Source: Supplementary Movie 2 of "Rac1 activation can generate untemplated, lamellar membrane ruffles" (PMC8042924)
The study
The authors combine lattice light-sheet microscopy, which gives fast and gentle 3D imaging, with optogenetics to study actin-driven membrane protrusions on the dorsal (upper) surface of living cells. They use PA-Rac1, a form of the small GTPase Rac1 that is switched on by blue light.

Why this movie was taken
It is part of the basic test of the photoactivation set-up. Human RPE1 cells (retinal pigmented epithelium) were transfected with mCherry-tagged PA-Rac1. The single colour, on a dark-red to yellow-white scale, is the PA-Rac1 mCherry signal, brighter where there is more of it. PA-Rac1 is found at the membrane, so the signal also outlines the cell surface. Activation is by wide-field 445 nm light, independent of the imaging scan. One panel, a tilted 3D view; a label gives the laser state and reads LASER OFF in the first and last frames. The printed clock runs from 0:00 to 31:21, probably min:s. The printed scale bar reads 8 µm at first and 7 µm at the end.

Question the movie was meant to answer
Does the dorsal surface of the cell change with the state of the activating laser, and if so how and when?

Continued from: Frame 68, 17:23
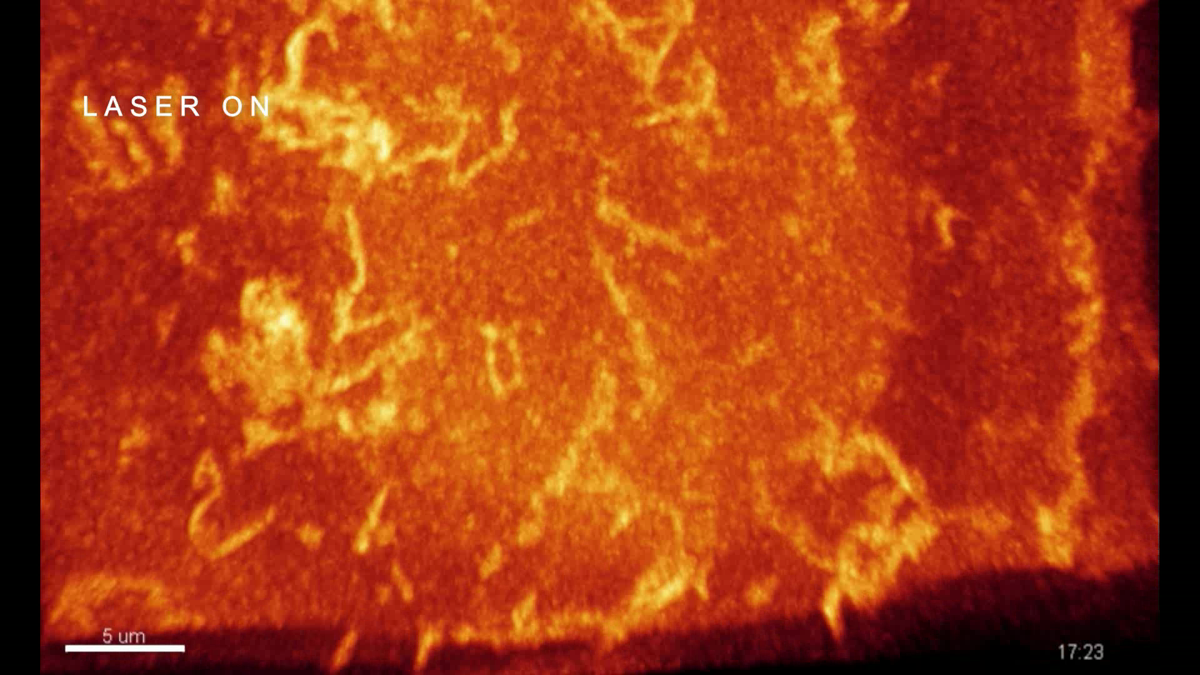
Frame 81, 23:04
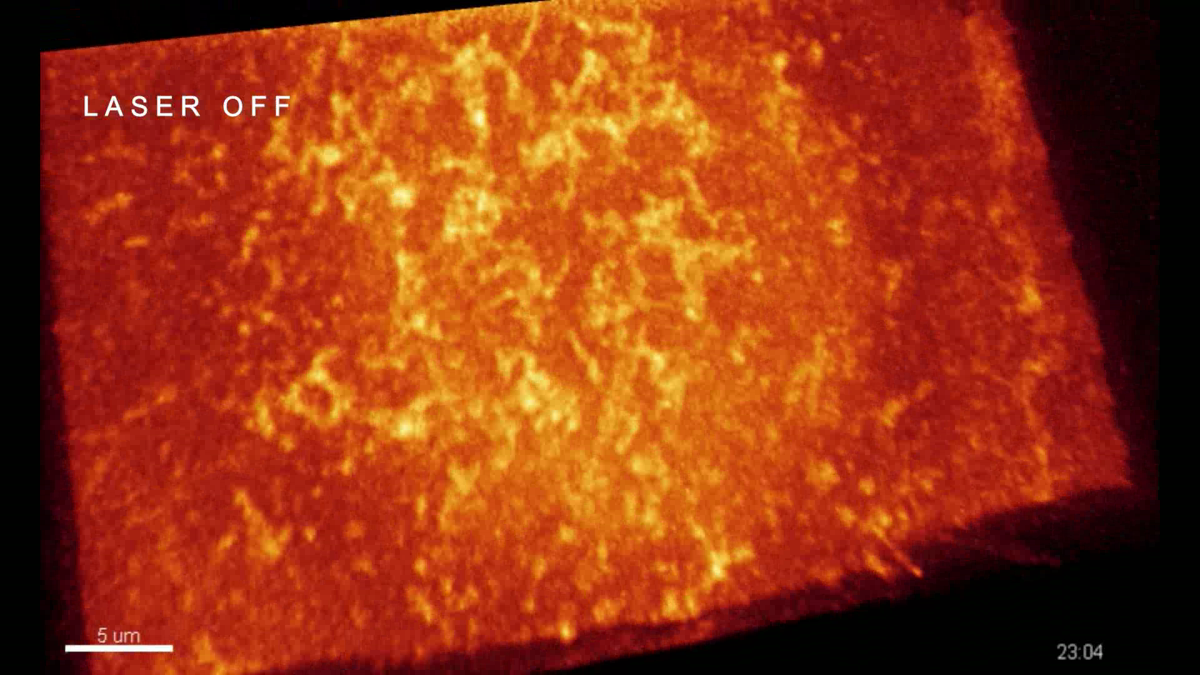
The dorsal membrane reverses its light response: with PA-Rac1 dark again, broad ruffles break down and small, scattered protrusions return. Until 19:08, still lit, long folds persist, and the band linking the ring-like fold to the far-flank ridge even strengthens, while raised relief on the dome thins to about 12% of its area. Light ends between 19:08 and 19:34. By 20:00 the ring is fraying, and by 20:27, about a minute after the switch, much of it is spots. In macrophages, ending PA-Rac1 activation lets some cup-shaped ruffles close into macropinosomes (PMC8203412); this ring crumbles instead. The far-flank ridge thins into pieces by 22:11–23:04, and the PA-Rac1-rich patch, already forked under light, shrinks to a loose little loop.

Meanwhile short curved folds and dots appear on the smooth dome from about 20:00 and raise its relief to about 22% by 23:04. This weakens my idea that an underlying nucleus kept it smooth; Rac1 activity more likely did, perhaps by drawing membrane and actin into ruffles.

Probably LOV2 recloses, WAVE loses active Rac1, and Arp2/3 networks disassemble, freeing membrane and actin for smaller structures. PA-Rac1 still marks the membrane, so loss of the reporter does not explain the change. Recovery is incomplete: some winding folds remain, and a few on the dome form only after the light ends.

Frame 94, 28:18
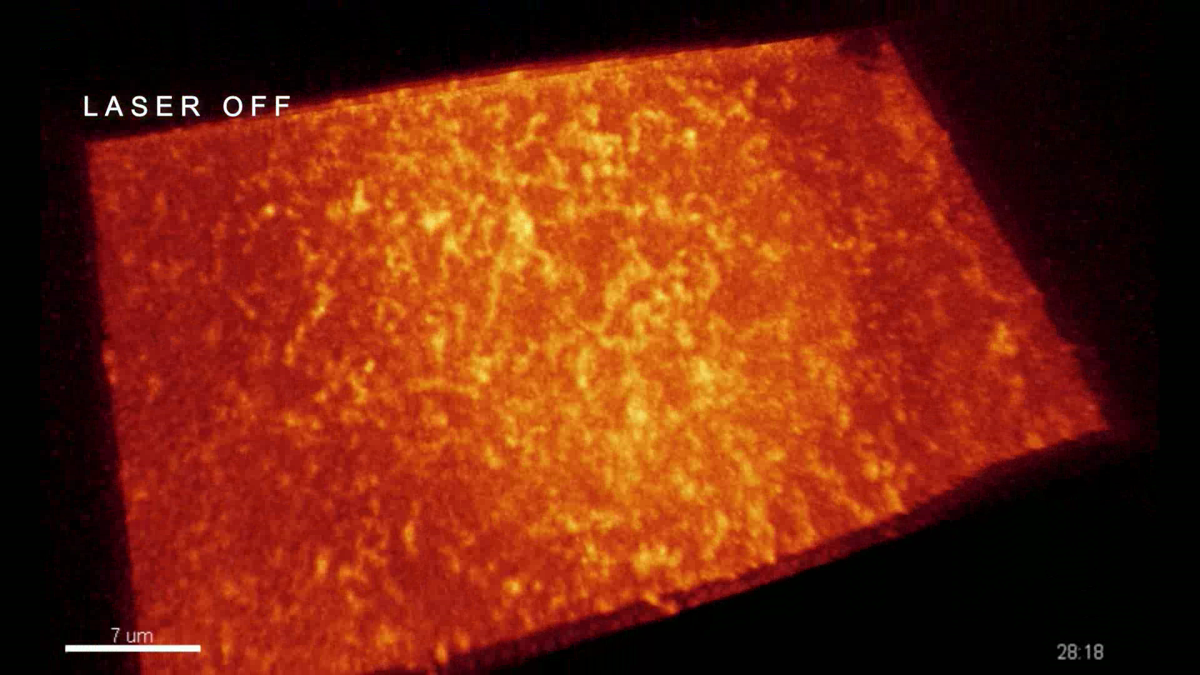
The dorsal membrane carries its recovery nearly to completion, settling back toward the fine, crowded relief it had before light. The small loop left from the PA-Rac1-rich patch opens by 23:56, collapses to a clump by 24:49 and is no longer recognisable by about 26:33. The winding folds on the dome shorten and break up, and the number of separate fold pieces per area rises by roughly a third until about 25:15–26:07 and then stops rising; by 28:18 mostly short protrusions and dots cover it. The slightly wider view makes the texture look finer, but cannot explain the lost folds.

The breakup thus continues for about six minutes after light ended, longer than the seconds to a few minutes expected for LOV2 closure. The slow step is therefore probably downstream: disassembly of existing Arp2/3 networks and redistribution of membrane.

The cell still builds isolated folds in the dark. A short flank ridge appears at 24:49 and fades soon after, another reaches about 4 µm by 28:18, and a thin, broken arc crosses the dome. They do not join into a network and are no longer than the isolated folds seen before light, so they fit the baseline of endogenous regulators or slight leak. PA-Rac1 still marks the membrane.

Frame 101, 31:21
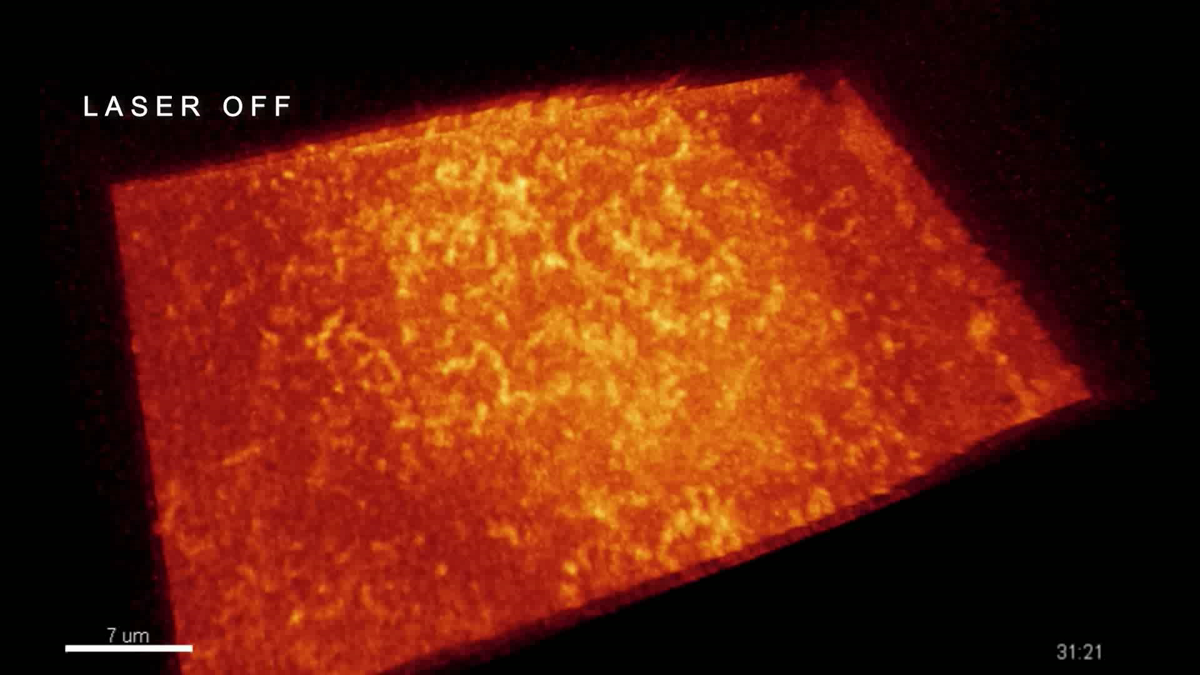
About 12 minutes after PA-Rac1 went dark, the dorsal membrane has settled into a restless steady state, making folds one at a time without rebuilding a ruffle network. On the dome, a PA-Rac1-rich clump grows into a forked fold roughly 5–7 µm long by 29:10, then breaks up and is unrecognisable by 30:29. The flank ridge seen at 28:18 splits within half a minute; its short remnants shift and bend, and by 31:21 a winding fold of about 5 µm lies near there. As the view tilts, thin fingers again stand off the crest, though when they returned cannot be judged.

Endogenous Rac regulators or slight leak probably drive these bursts. Most are close in size to the 4–5 µm folds of the first two minutes, so the shape of the surface is back near its baseline. The crowded centre, however, stays dimmer than at the start in a similar view; bleaching or lower PA-Rac1 and membrane density there could each explain this.

In this cell, then, broad ruffling follows the light: ridges within about half a minute and a network by about a minute, continual turnover while lit, and decay over several minutes. No PA-Rac1-free control appears here, but in prostate cancer cells a GDP-locked PA-Rac1 gave no ruffles under 445 nm light (PMC4029798), which argues against an effect of the light itself.

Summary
An RPE1 cell carries PA-Rac1, a Rac1 whose effector face is caged by LOV2. Blue light uncages it, and active Rac1 probably drives WAVE–Arp2/3 branched actin that lifts dorsal membrane into ruffles. In the dark (0:00–8:59), the membrane bore mostly short, crowded, constantly remodelling protrusions, a few isolated folds of 4–5 µm, and thin fingers on the crest, with one leaning projection of about 7 µm at 6:44. Light came on between 8:59 and 9:22. Ridges stood on the flank at 9:22, branched by 9:45, and ridges, arcs and loops crossed dome and flank by 10:30. While lit, folds lengthened, joined, broke and vanished, many within a minute or two, while much of the dome became smooth between them (14:38, 17:23). No ring visibly closed into a macropinosome. Light went off between 19:08 and 19:34. Folds were fraying by 20:00 and crumbling by 20:27, and short protrusions densely covered the dome by 22:11, though some winding folds remained at 23:04. The relief became finer until about 25–26 min, and to 31:21 isolated folds kept forming. The mCherry signal shows PA-Rac1's location, not its activity.

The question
Yes, in this cell the dorsal surface changes with the laser. Short protrusions give way to long, mobile ruffles, first as ridges at most about 23 s into light (8:59 against 9:22), then as a network by about a minute (10:30). Ruffling continues throughout illumination (14:38, 17:23). It starts to fray within about half a minute to a minute of darkness (20:00) and decays over about six minutes. The similar views at 0:00 and 31:21 show near-complete recovery of shape, although the crowded centre stays dimmer, perhaps from bleaching. The movie answers when and how the surface changes clearly, but why only partly. It shows one cell and one light cycle, without a PA-Rac1-free control. Supplementary Movie 3 of the same study shows another cell doing the same: long ruffles within about a minute of light, still present about two minutes after it stops and largely gone by about six. In other cells, a GDP-locked PA-Rac1 did not ruffle under 445 nm light (PMC4029798). The changing view complicates exact onset and size, and a few folds were aligning at 8:59, before light.

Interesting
First, the lit dome loses much of its short relief, which returns in darkness: raised folds cover about 12% of it just before the light ends and about 22% by 23:04. Ruffles may compete with small protrusions for actin or membrane; in fibroblasts, losing Arp2/3 increases filopodia (PMC7882613). I am fairly sure of the change, unsure of the cause; a fixed-view movie with actin and membrane markers, with or without Arp2/3 inhibition, could test it.

Second, folds stay patchy and short-lived under wide-field light, and rings do not close. Local WAVE supply, membrane tension or inhibitory feedback may limit them. In macrophages, cups stall while PA-Rac1 stays lit and some close when the light stops (PMC8203412), yet here the ring-like fold crumbled after the light stopped. The turnover is clear, the mechanism a guess; imaging WAVE and a Rac activity sensor with spectra compatible with 445 nm activation, while altering tension, could separate these.

Third, ruffles appear within seconds to a minute but take about six minutes to disappear, longer than the LOV2 relaxation times of 6–7 s in cells to about 80 s when purified (PMC7547724). Actin disassembly or membrane redistribution may be rate-limiting. I am fairly confident of the difference, since the laser label fixes each switch to within half a minute, though LOV2 closure was not measured in this cell; LOV2 variants with different closure rates, or cofilin perturbation, could test whether decay follows uncaging or actin.

